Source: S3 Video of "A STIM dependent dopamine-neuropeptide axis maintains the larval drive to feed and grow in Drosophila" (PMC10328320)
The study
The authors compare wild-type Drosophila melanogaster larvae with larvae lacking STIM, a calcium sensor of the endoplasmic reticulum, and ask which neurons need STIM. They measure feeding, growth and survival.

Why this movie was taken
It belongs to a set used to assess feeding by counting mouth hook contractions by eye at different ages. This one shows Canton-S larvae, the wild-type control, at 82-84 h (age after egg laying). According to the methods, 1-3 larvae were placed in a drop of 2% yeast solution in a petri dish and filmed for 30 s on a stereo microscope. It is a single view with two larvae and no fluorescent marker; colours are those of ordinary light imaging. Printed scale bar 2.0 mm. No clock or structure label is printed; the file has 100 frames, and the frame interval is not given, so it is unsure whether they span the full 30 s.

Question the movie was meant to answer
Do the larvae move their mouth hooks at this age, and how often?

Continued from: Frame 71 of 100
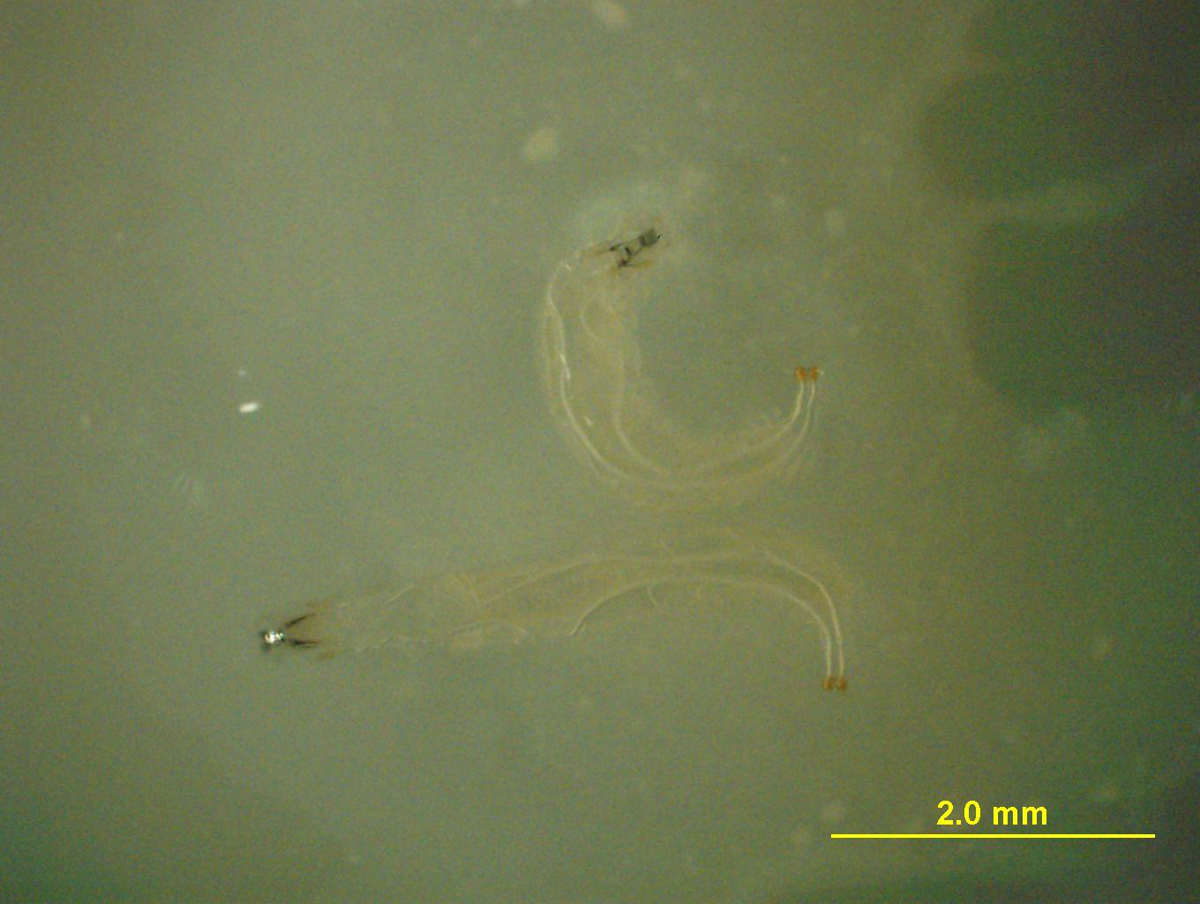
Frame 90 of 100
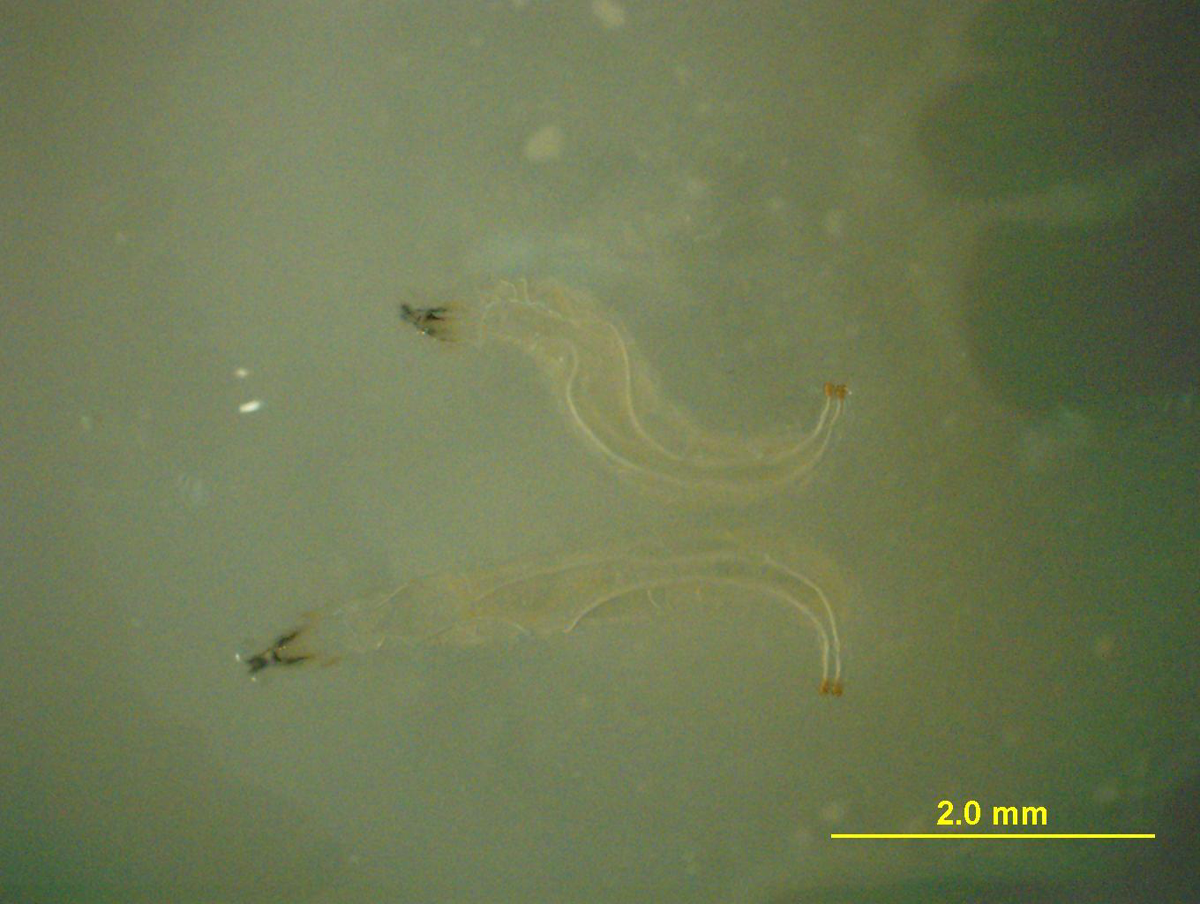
The upper larva ends its withdrawal by throwing its head to the other side, and only then starts stroking again. Until about frame 80 it keeps shortening and turning, moving its head skeleton back by another 0.75 mm or so. The hooks make no forward stroke from frame 64 to about frame 81, so this retreat was a real pause in feeding movements that led into a turn. In frames 80-84 the head swings over and reaches out. It ends about 1.5 mm from where it was at frame 71 and points the same way as its neighbour's, while the spiracles move only about 0.2 mm. The rear keeps its bend and the front reverses, making an S, as expected if front body-wall contraction switched sides. The anterior tracheae are still folded, so the front segments have not fully lengthened.

Working in new yeast, this larva strokes forward near frames 84 and 89. In the second stroke hooks and arms advance by over 0.3 mm, then begin to return by frame 90 while swinging sideways.

The lower larva, tail anchored, keeps its rhythm throughout, with forward peaks near frames 76 and 84, returns of about 0.3 mm, and another advance under way at 90. Swallowing is not visible.

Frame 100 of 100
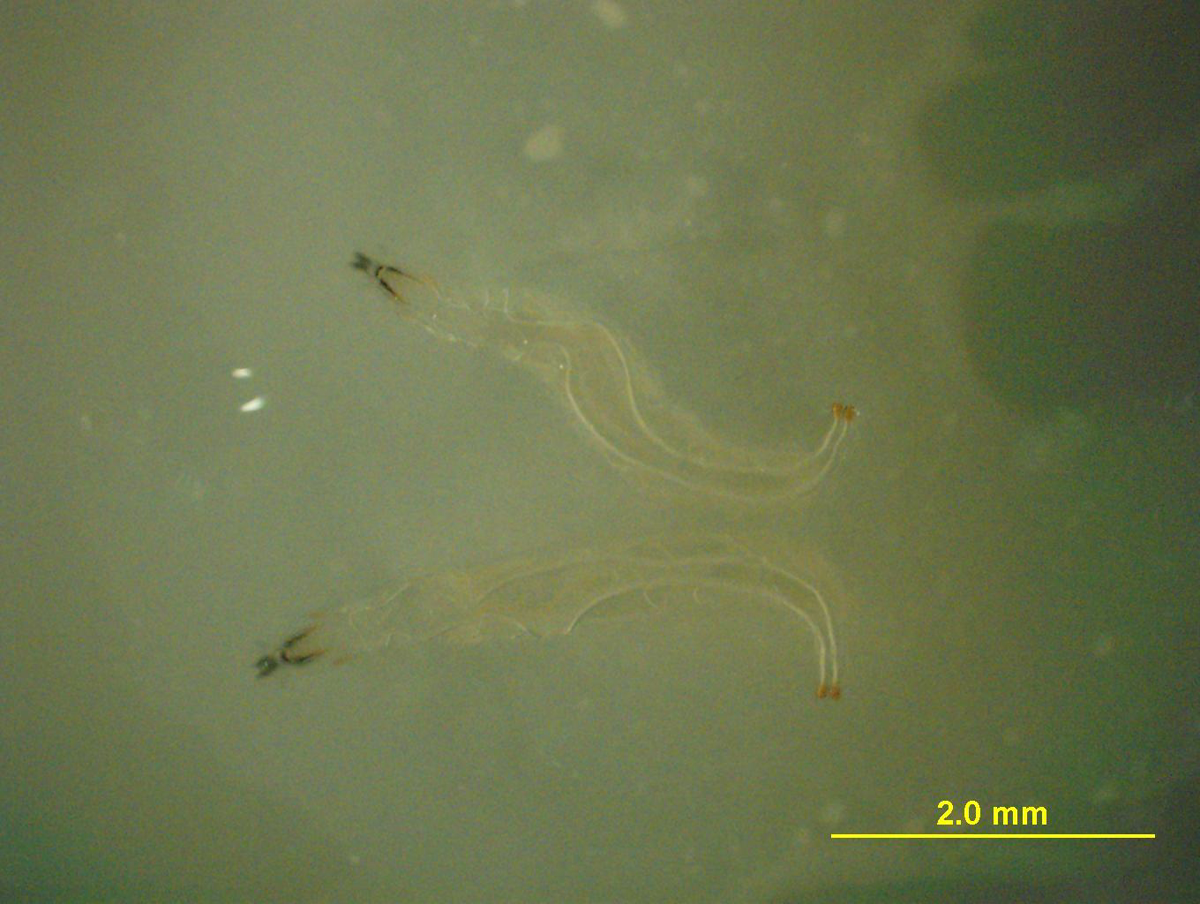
The upper larva completes its turn by lengthening its front into fresh yeast while it continues to stroke. Its head lands about 0.4-0.5 mm further out while its spiracles shift only about 0.13 mm. Its length along the curve recovers from roughly 3.4 to about 3.6-3.7 mm, and the tracheae behind the head partly unfold, as expected if shortened front body-wall muscles relax and body fluid pressure extends the head. The head skeleton finishes a retraction at frame 91, drives forward by about 0.4 mm to frame 94, draws back by about 0.2 mm to frame 97 and is advancing again at the end.

The lower larva draws hooks and arms back by about 0.24 mm to frame 94, advances to a peak near 97, then returns by about 0.12 mm. Its spiracles and the tracheae behind its head barely move, so muscles of the head skeleton probably do most of this work.

Both wild-type larvae therefore move their mouth hooks rhythmically at this age, one stroke in about 5-7 frames. Here they run nearly opposite, one retracted at 94 and advanced at 97, the other the reverse. Each stroke is followed smoothly over several frames, so the count per frame is secure; the rate in real time and actual ingestion remain unresolved.

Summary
Each larva feeds by driving its cephalopharyngeal skeleton back and forth; antagonistic muscles probably act under a central rhythm, which STIM-dependent calcium entry could help sustain. Body-wall muscles meanwhile aim the head at new yeast. The arched larva barely moved its head until frame 7, then stroked without a break, with forward peaks near frames 9, 15, 20, 25, 30, 37, 44, 49, 55, 62, 69, 76, 84, 91 and 97. Its head reached outward as it did so, and its tail stayed nearly fixed apart from one slip of about 0.3 mm around frames 42-46. The kymograph across its head shows the later part of this series, hooks and splayed rear arms alternating on the line.

The straight larva stroked in bouts: peaks near frames 3, 9 and 14, then 29, 35, 40, 45, 51, 57 and 64, then 84, 89 and 94. In each of the two gaps it shortened, withdrew its head and threw it to a new side, first curling toward its tail (frames 23-29), then reversing (frames 80-84).

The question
Yes, both larvae move their mouth hooks, and the movie shows this clearly. The arched larva makes 15 forward strokes, one per 6.3 frames on average (range 5-8). The other makes 13, one per 5-7 frames within a bout, with no clear stroke between frames 14 and 29 or between 64 and 84.

How often in real time is answered only partly. If 100 frames span 30 s, the arched larva's rate is roughly 0.5 per second. At about 12-13 frames per second it would be about 2 per second, close to the 109-116 retractions per minute of several populations of 48 h larvae on yeast in other work [PMC8293711]. Swallowing is not visible, and this movie holds no STIM mutant. In the companion movie of one STIM-lacking larva of this age, the head skeleton shows no stroke of comparable size in 100 frames; that is one animal, also with no known frame interval.

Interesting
First, slow aiming and stroking go together, but withdrawal and stroking do not. The arched larva keeps stroking while its head reaches and sweeps, its interval lengthening only from about 5.6 to 6.6 frames, whereas the other stops during both withdrawals. Feeding and turning circuits may run side by side until a switch, perhaps like that of hugin neurons, which suppress intake and promote locomotion [PMC4068981], favours one. I am fairly sure of the pauses, less of the cause; silencing candidate switch neurons while filming at a known frame rate would test it.

Second, a glint returns at the arched larva's head tip in most retractions and is nearly absent at full protraction, and the head skeleton looks shortest, about 0.27 against 0.34 mm, midway through the return. The head probably tilts as the hooks draw back, giving a scooping stroke; in other work dedicated muscles and motor neurons tilt the head during feeding [PMC4529123]. I am fairly confident of the tilt, less of the scooping; side-view filming would decide.

Third, the upper larva shortened and withdrew its head before both of its large turns (frames 15-23 and 64-80). Shortening may free the head from yeast or prepare the front muscles for the turn. Two examples in one animal make this a guess; counting withdrawals before turns and imaging muscle calcium on both sides would test it.

